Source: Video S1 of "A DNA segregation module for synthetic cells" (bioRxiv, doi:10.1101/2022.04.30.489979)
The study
The authors work without cells. They build micrometre-scale droplets from two populations of Y-shaped DNA motifs. Each population has its own self-complementary sticky ends, so it binds only its own kind. A six-arm DNA linker joins the two populations. In the light-sensitive version the linker carries nitrobenzyl groups and splits in two under UV or 405 nm light. The authors study how such droplets behave after linker cleavage and heating, in bulk solution and inside compartments.

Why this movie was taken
It is the bulk condition, with no surrounding compartment. Droplets were illuminated with a UV lamp for 5 min to cleave the linker and filmed at 55 °C by confocal microscopy. Upper left: green DNA population. Upper right: blue population. Lower right: brightfield, showing both. Lower left: composite of the channels; overlap of green and blue looks cyan. The dyes are ATTO-488 and ATTO-647N (probably green and blue respectively). The printed clock runs from 0 to 13 min. Scale bars 20 µm.

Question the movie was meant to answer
How do the droplets, and the distribution of the two DNA populations, behave over time in bulk at 55 °C after the linker is photocleaved?

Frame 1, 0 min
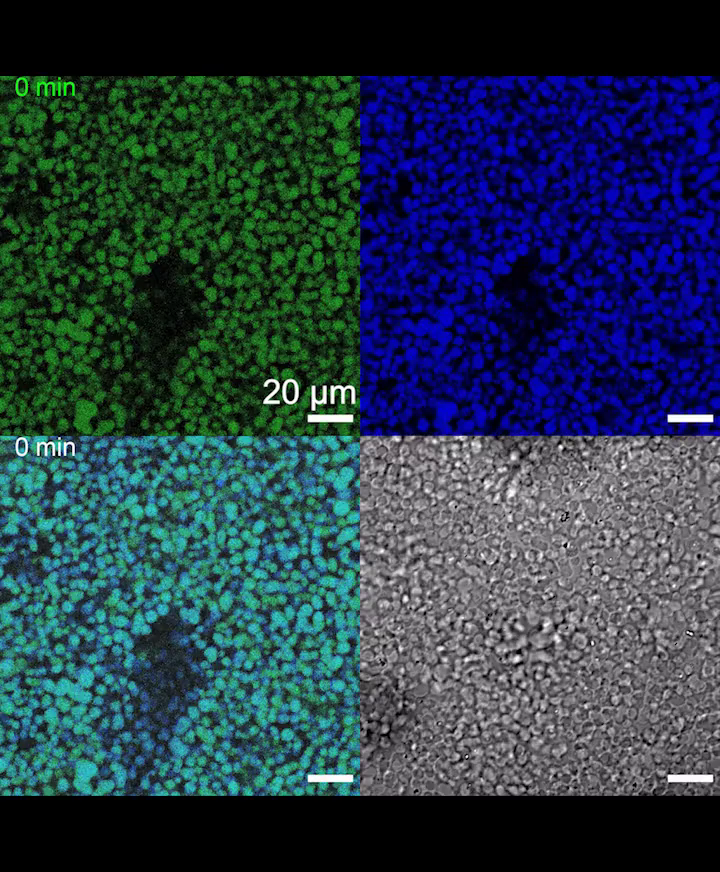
These droplets are a cell-free model of membraneless compartments: Y-shaped DNA motifs pair through sticky ends into a network that condenses out of solution. Each motif population pairs only with itself, so the six-arm linker, which binds both, is what makes mixing favourable. UV splitting of its nitrobenzyl sites should remove those cross-links and leave two networks that gain more from binding their own kind. Heating to 55 °C probably makes sticky-end bonds break and re-form quickly, so motifs can rearrange and touching droplets can fuse. The movie tests whether lost cross-linking then drives demixing, with no compartment wall to confine the products.

At the start, the two populations still share the same droplets. The ATTO-488 and ATTO-647N signals (dye assignment probable) overlap in most bodies, and neither shows obvious separate domains. The droplets are roughly 4–6 µm across, mostly rounded and densely packed, with some touching or joined, apart from a sparse patch near the centre. A few areas show mainly the ATTO-647N population, which could reflect out-of-focus droplets or unequal detection as easily as early sorting. If the UV dose cut the linker, which this frame cannot show directly, the droplets are mixed but no longer held that way, and reorganisation has barely begun.

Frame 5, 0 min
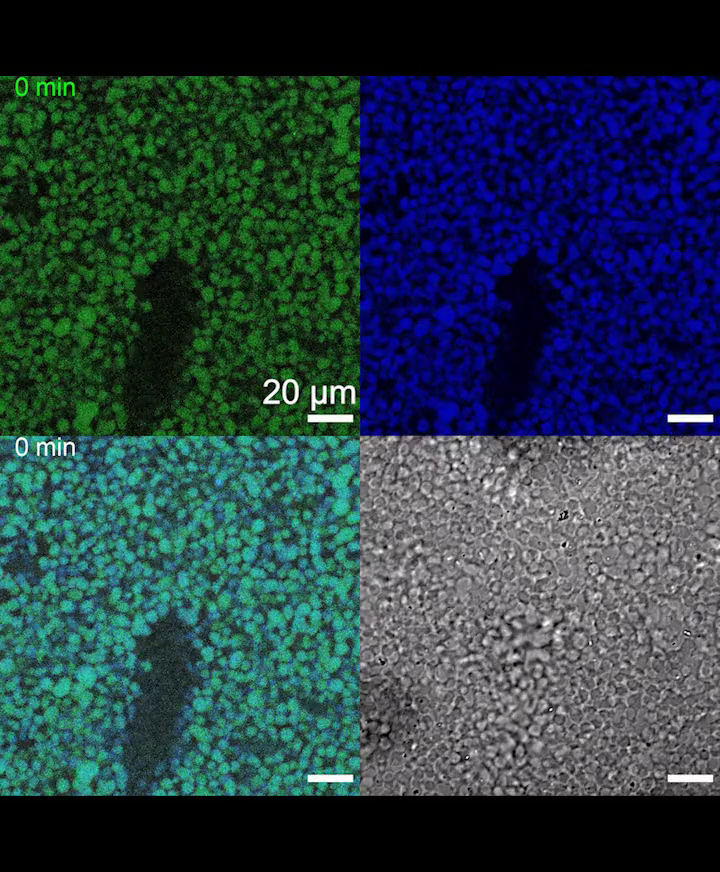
The two DNA populations remain mixed: droplets still carry both the ATTO-488 and ATTO-647N motifs, keep roughly the same size and packing, and show no clear internal domains. Less than a minute has passed on the clock, so if the linkers are cut, the motifs have not yet rearranged over distances this imaging can resolve.

The main change is physical. The central gap lengthens and empties in both channels together, so whole mixed droplets have left the optical section rather than one population dissolving. Brightfield still shows crowded, coarse bodies there, so the droplet layer has probably lifted or shifted in depth, perhaps with convection or focus drift during heating. The patch beside the gap that had looked mainly ATTO-647N has largely gone, favouring the earlier out-of-focus reading over early sorting. ATTO-647N is slightly dimmer overall, but bleaching, heating or focus could explain that without motif loss.

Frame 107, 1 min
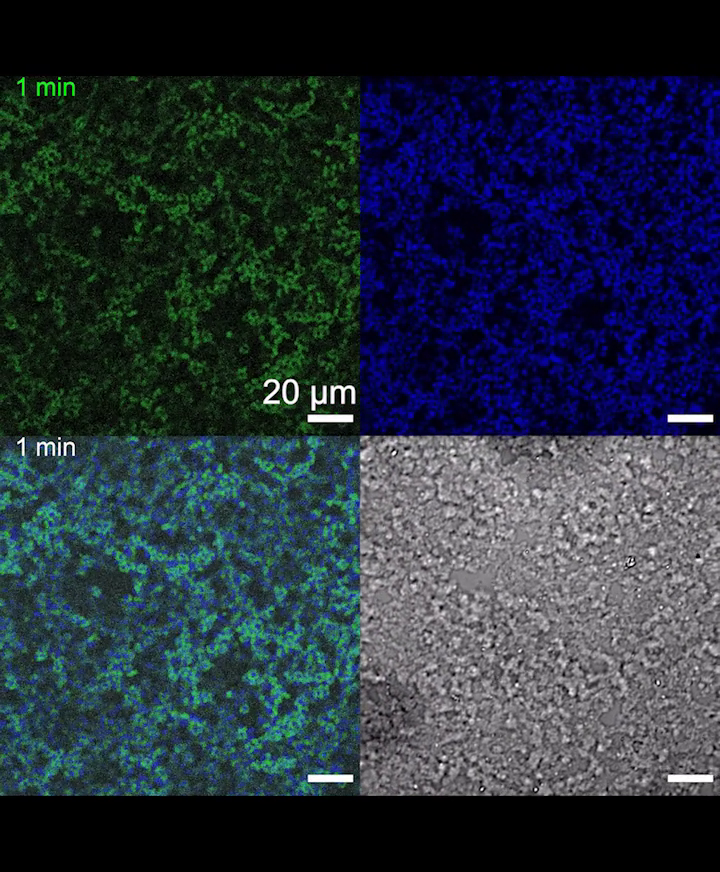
The two DNA populations have begun to demix, over distances of only a few micrometres. Within seconds the round mixed droplets lose their outlines and run together into touching clusters. Inside these, ATTO-488 motifs then form small rings and linked strands with dim centres, while ATTO-647N motifs gather into compact spots, many lying inside or beside those rings. The split builds gradually: the local correlation between the two signals falls from about 0.8 to 0.5 as the clock reaches 1 min, and to 0.3 by now. This fits cut linkers: at 55 °C, sticky ends probably exchange fast enough for each motif to find its own kind. The arrangement suggests the ATTO-488 phase partly wets the ATTO-647N domains, perhaps because it has the lower interfacial tension with the solution.

Brightfield turns granular with a few smooth, open patches. ATTO-488 signal also falls and becomes patchy, so some of its motifs may be dissolving or leaving the optical section; bleaching could contribute. The layer drifts by about 35 µm, carrying the original gap with it, and that gap largely fills with DNA bodies, supporting the view that it reflected droplet movement or depth rather than DNA loss. A second patch, sparse from the start, moves in toward the centre and empties; brightfield shows a smooth opening inside it.

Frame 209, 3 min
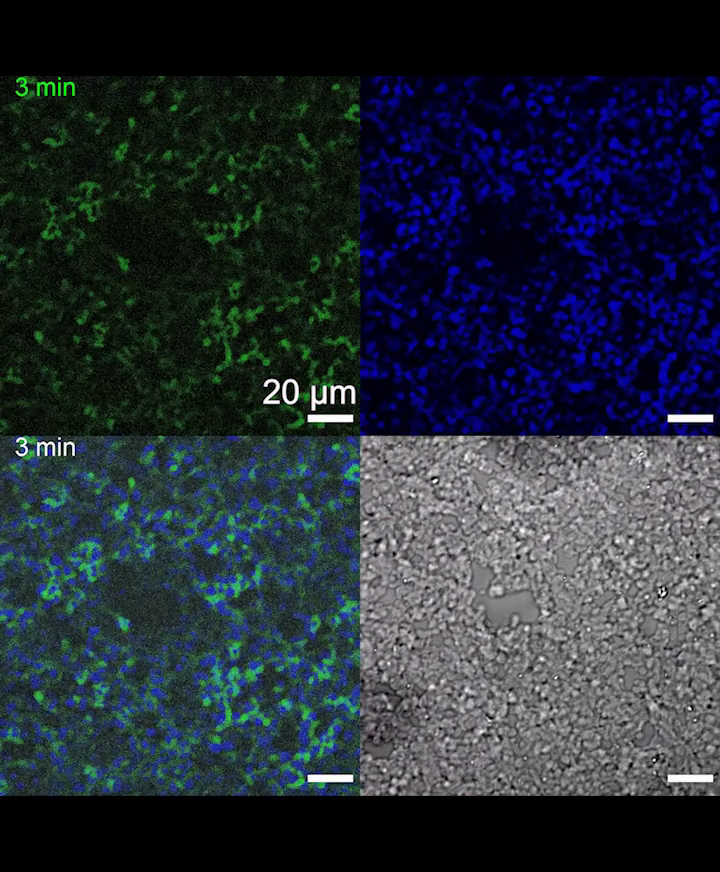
The two DNA populations keep demixing, and the early fine pattern is coarsening. ATTO-647N motifs now form fewer, larger and brighter bodies, growing gradually from spots of about 2–3 µm to rounded or elongated ones of roughly 3–5 µm. Many of the ATTO-488 rings give way to thicker patches and branched strands wedged between these bodies, so overlap drops while the two phases stay in contact. Liquid-like fusion of like domains, driven by interfacial tension, is the likeliest cause, though motif exchange through solution could add to it. The elongated ATTO-647N shapes are probably partners still relaxing after merging.

Brightfield now shows smooth, sharply bounded openings. The largest, now at the centre, is not the gap seen at the start but the second one, brought inward as the layer drifts another 20 µm. Both DNA signals are low there and its smooth area has grown, so at least part of this gap is truly droplet-free, probably because the connected droplet layer is pulling together. ATTO-488 remains sparser, so partial dissolution is still possible, but bleaching is not excluded.

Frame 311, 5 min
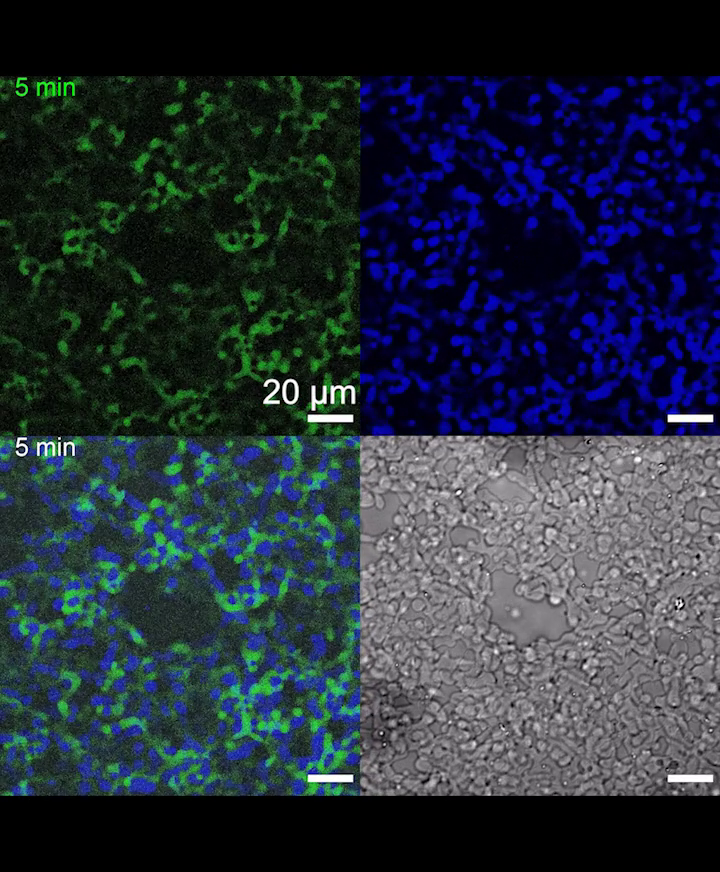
The demixed DNA network is still coarsening as a liquid, and like domains keep merging while the two phases stay attached. ATTO-647N bodies gradually become fewer and thicker, many now about 4–6 µm across, and some join into longer strands, including one along the upper edge of the central gap. ATTO-488 motifs form thicker walls and branched bridges around them, and the dim centres of several ATTO-488 rings hold ATTO-647N domains. These rings correct my earlier suggestion that they were mostly giving way to patches, and they strengthen the case for ATTO-488 wetting ATTO-647N.

The central gap widens and its edge smooths, while other openings grow in brightfield. Interfacial tension is probably pulling the connected layer into thicker strands, so solution-filled spaces enlarge without DNA having to dissolve. ATTO-488 domains also brighten, which argues against steady bleaching or dissolution as the main cause of their earlier dimness; motif concentration or a focus shift could explain the recovery.

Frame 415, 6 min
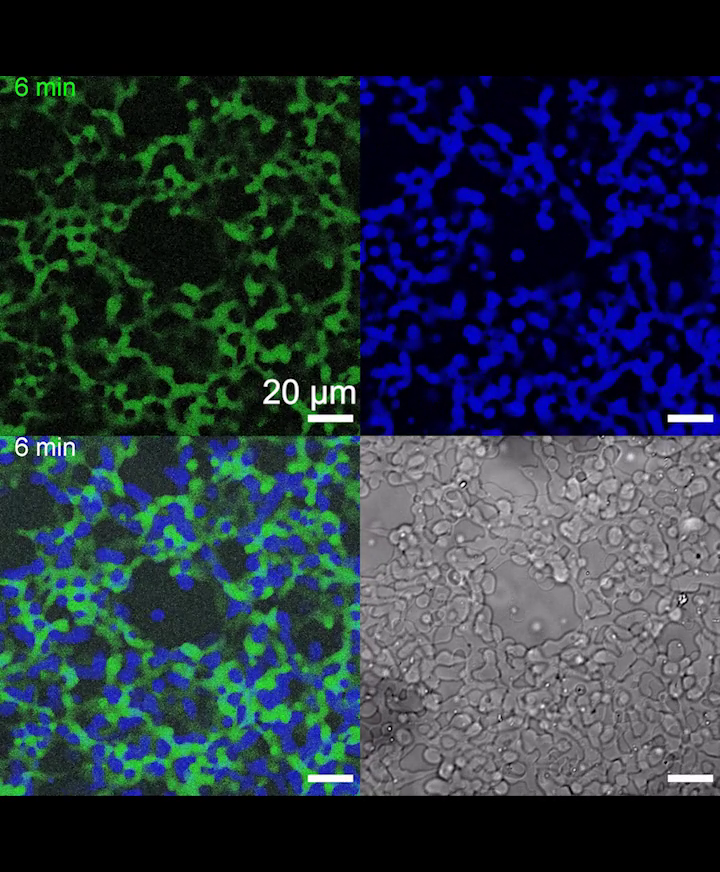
The two demixed DNA liquids are now coarsening as interlocked networks. ATTO-647N bodies join steadily into thicker, branched strands, while ATTO-488 patches brighten and link into an almost continuous mesh. Brightfield bodies also become larger and smoother, and several solution-filled openings widen, consistent with interfacial tension reducing surface area. The stronger ATTO-488 signal makes net dissolution less likely, though settling into the optical section could contribute.

The ATTO-488 phase probably also slows its partner's coarsening. Left of the central gap, a cluster of ATTO-647N droplets stays separate within a honeycomb of ATTO-488 walls, whereas ATTO-647N bodies elsewhere merge. Those walls would have to drain or break before the enclosed droplets could fuse.

A round ATTO-647N droplet also comes into view inside the central gap, probably drifting in from its edge or another depth. It has no detectable ATTO-488 coat, so wetting looks partial, and some single-population droplets can exist apart from the network.

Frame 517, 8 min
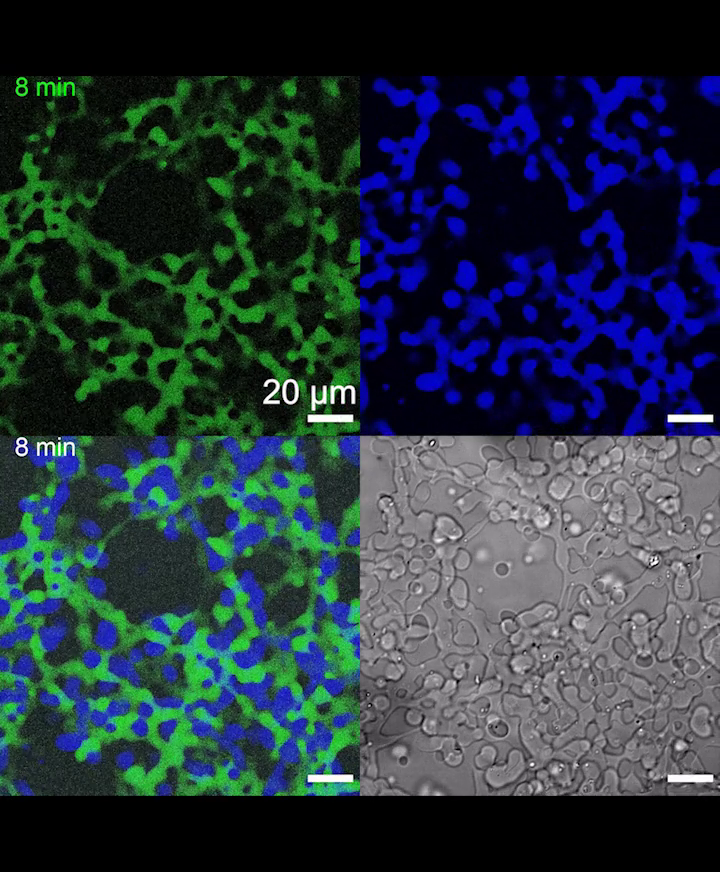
The two DNA liquids remain demixed and attached, but their shapes are diverging. The ATTO-488 population is becoming the continuous matrix, brightening and thickening into a mesh. The ATTO-647N population is gathering into fewer, larger bodies: many are now roughly 7–10 µm across, and several below the central gap stand as separate rounded islands, although branched strands persist farther from it. This qualifies my picture of two equally interlocked networks. Fusion and retraction under interfacial tension probably drive the steady change, at a pace set by how fast sticky ends swap partners.

The network is also pulling open its solution-filled spaces. The central gap becomes rounder, and part of its upper rim is reduced to a fine ATTO-488 thread, probably stretched by retraction on either side. The honeycomb beside it keeps some enclosed ATTO-647N droplets, though fewer and larger. The free droplet in the gap gradually fades from view; brightfield still shows round bodies there, favouring movement in depth over dissolution.

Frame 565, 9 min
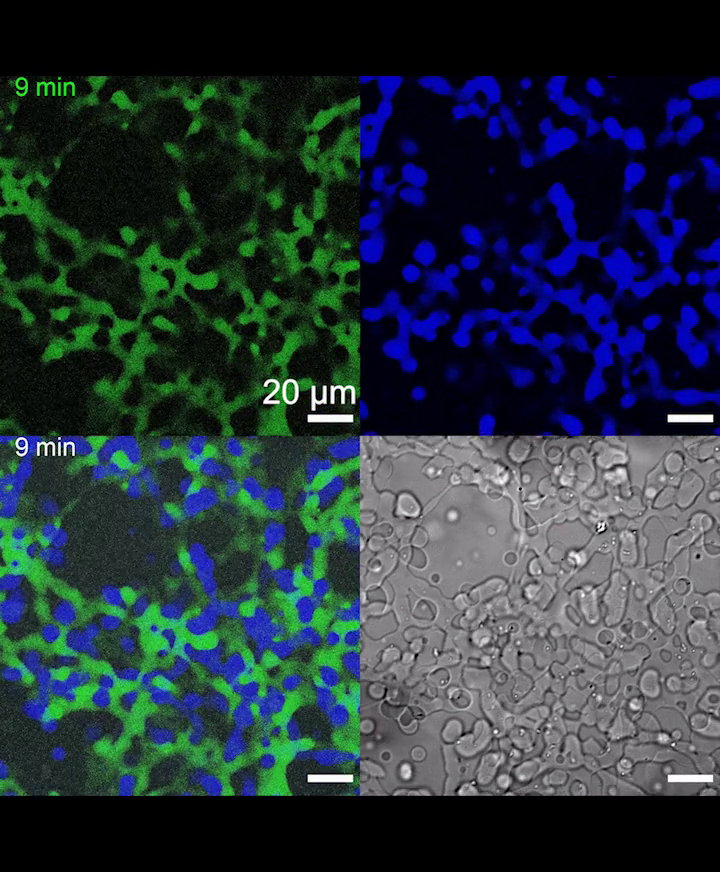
The two demixed DNA liquids stay attached, and the layer now moves faster, by about 24 µm, and begins to draw together: brightfield spacings along its path start to shorten slightly. Interfacial tension reeling in a connected network would do this, whereas a pure stage shift would leave spacings unchanged.

Other apparent losses are probably changes of depth. Beside the central gap, an arched ATTO-647N strand comes to look like a short rod, but its free arm does not retract: the arm's tip stays in place while its signal falls by nearly half and ATTO-488 around it dims too. Farther along, the link between two thicker ATTO-647N bodies fades in the same way. The ATTO-488 mesh looks more interrupted beside the gap, yet in brightfield the gap keeps its width of about 40 µm and the fine thread on its rim persists. These changes therefore give little reason to drop the idea of a continuous ATTO-488 matrix.

The free ATTO-647N droplet, still visible in brightfield, travels roughly 20 µm across the gap to its far side. Two ATTO-647N droplets at the gap's edge draw together without clearly fusing, perhaps because a film between them has not yet drained.

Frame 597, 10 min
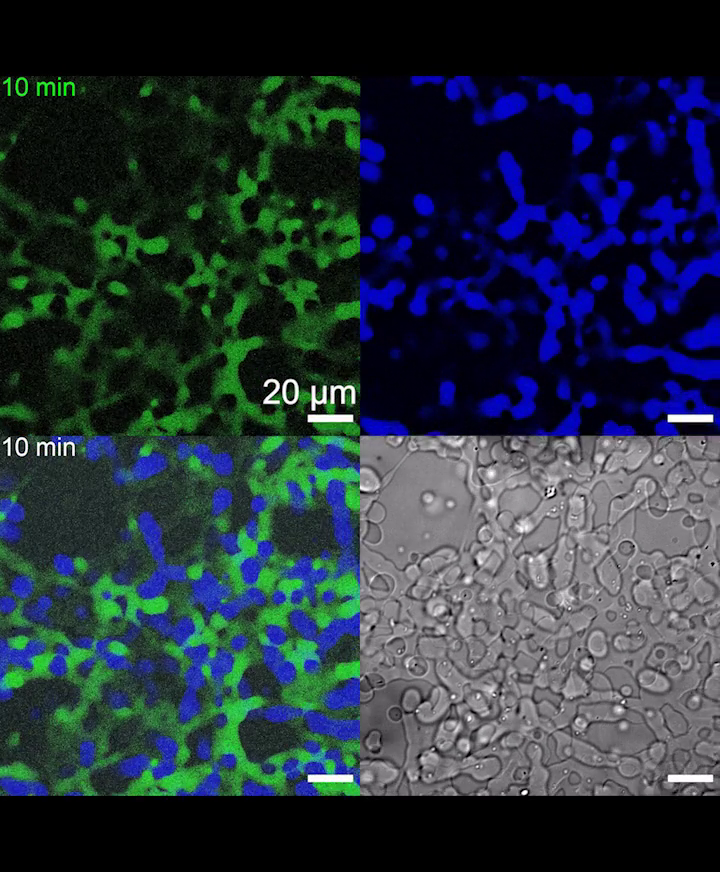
The demixed DNA network moves another 27 µm in about half a minute and contracts as it goes: brightfield spacings between its parts shrink by roughly 2–4%. Free droplets in the central gap lag behind it. The network is therefore probably being drawn in through the solution by its own interfacial tension, rather than carried as a rigid sheet, though flow could help move it. The ATTO-647N rod beside the gap nearly keeps its length, and the two droplets at the gap edge still do not clearly fuse.

A round ATTO-647N droplet comes into the optical section near the rod's tip, just where brightfield shows the free droplet arriving after crossing the gap. It closes in by a few micrometres without fusing, perhaps because the two lie at different depths.

ATTO-488 and ATTO-647N dim together on the gap side of the layer, while brightfield bodies remain there. This favours a tilt or depth shift for the ATTO-488 mesh's recent weakening. The motion also brings in rounded openings bordered by ATTO-488 walls and long ATTO-647N strands, so neither population alone forms the network's boundary with solution.

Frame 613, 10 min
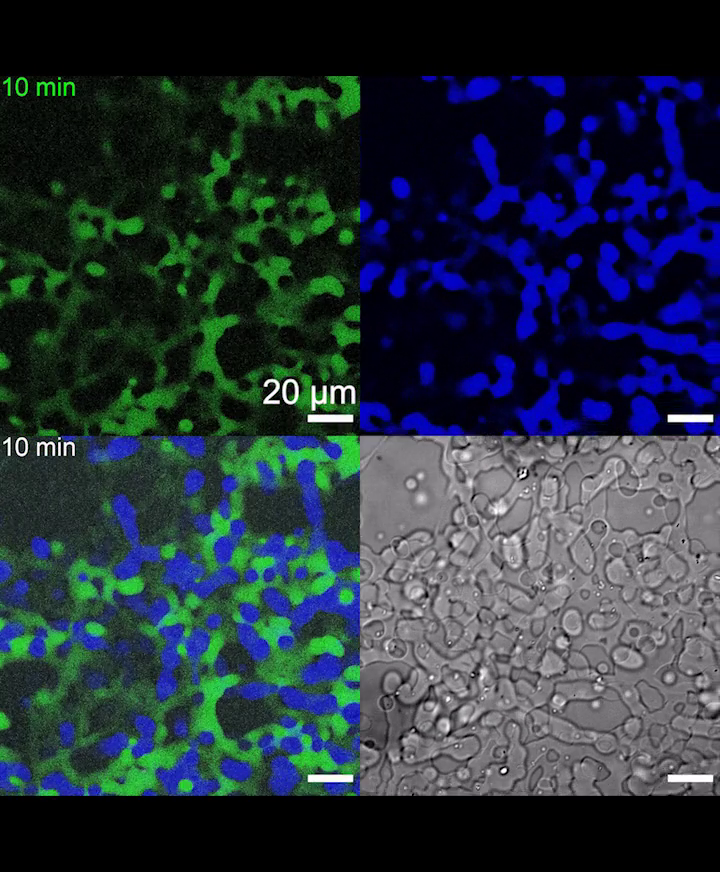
The demixed DNA network moves roughly 14 µm in about 16 s, with no clear fusion or rupture, and its brightfield spacings shorten by another 1% or so. The ATTO-647N rod keeps its length and its forked base, a peanut-shaped pair nearby keeps its waist, and the large opening bordered by ATTO-488 keeps its outline. Such uneven shapes still store interfacial energy, but their persistence over so short a time does not show arrest. From 3 to 8 min, ATTO-647N bodies widened by only about 0.8 µm per minute, so little change is expected here. Other Y-motif droplets at their phase transition temperature relax in about 1–26 s per micrometre of size, depending on sticky-end length (PMC10044877). The two populations keep sharp, complementary territories with no sign of remixing, as expected if the linkers remain cut.

In brightfield, a few round bodies inside the central gap shift relative to one another and to the surrounding network. They are probably free droplets suspended in solution. Neither DNA signal is clear there, so they likely lie outside the optical section and their composition is unknown.

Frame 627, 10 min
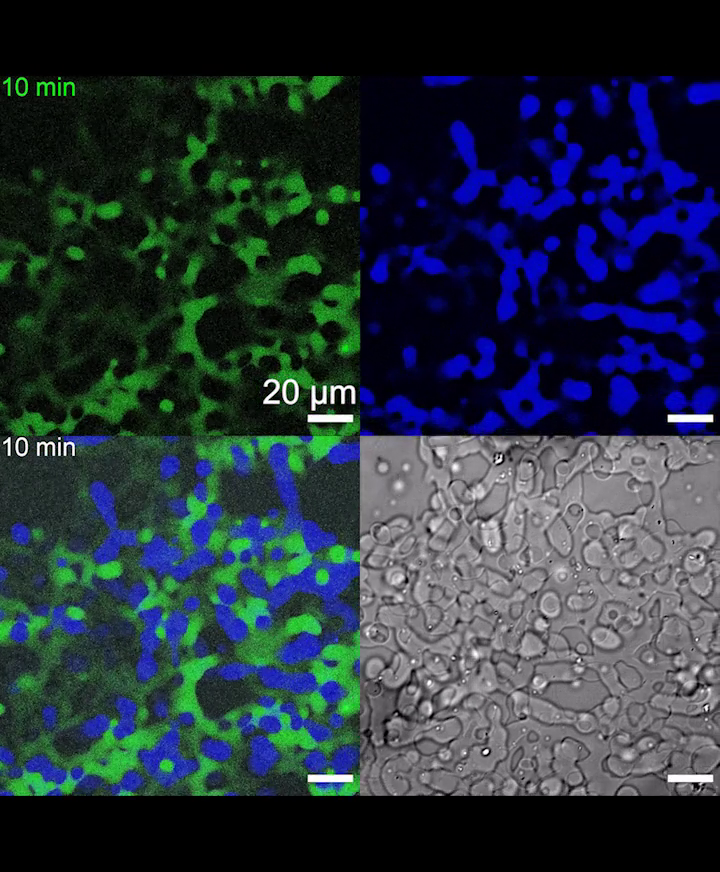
The demixed network reshapes only slightly over about 14 s. It moves another 12 µm or so and draws together by about 1% in brightfield, while the forked ATTO-647N rod and the peanut-shaped pair keep their shapes. In the long ATTO-647N strand beside the large opening, the ledge where two stretches meet becomes smoother, a small change that fits continuing relaxation, although a depth shift could contribute. There is no clear fusion, rupture or remixing.

The motion brings a useful arrangement fully into view: a rounded ATTO-488 droplet sits inside a star-shaped ATTO-647N body, and another lies within a broad ATTO-647N strand farther off. Both fill dark holes in the ATTO-647N signal, so these holes contain the other DNA liquid rather than solution. Merging ATTO-647N arms probably closed around them, though one optical section cannot show whether they are sealed above and below. These inclusions qualify my picture of ATTO-488 as the enclosing phase: either population can surround the other locally, probably depending on how the domains met and merged.

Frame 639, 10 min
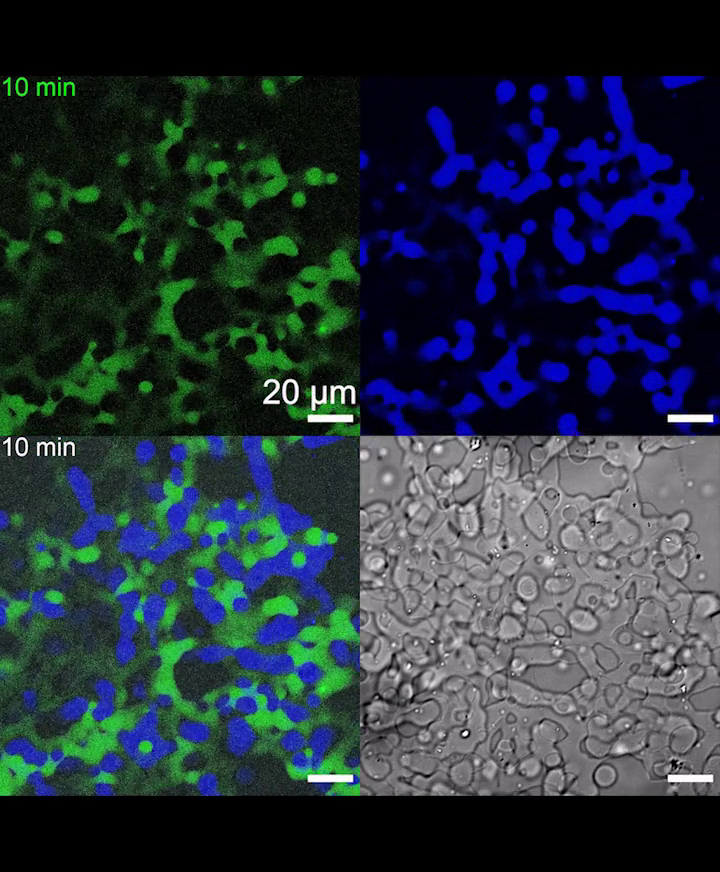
The demixed network shows no clear fusion, rupture or remixing over about 12 s, while it moves roughly 13 µm and draws together by about 1% in brightfield. The ATTO-488 inclusions stay inside the star-shaped ATTO-647N body and the broad strand, without visible shrinkage or escape. Their sharp outlines fit two DNA liquids that barely mix once the linkers are cut, although so short an interval cannot rule out slow exchange.

One thin feature is held unusually well. A slender ATTO-647N tail left of the large opening, only about 2 µm wide, neither retracts nor breaks, although a free thread this thin should relax sooner than the thick bodies. Adjoining ATTO-488 liquid, or a connection above or below the section, probably helps hold it, but 12 s is a weak test.

The motion also exposes the network's far border. There, rounded ATTO-488 lobes and a blunt ATTO-647N knob both project toward open solution, supporting the earlier view that neither population fully coats the other.

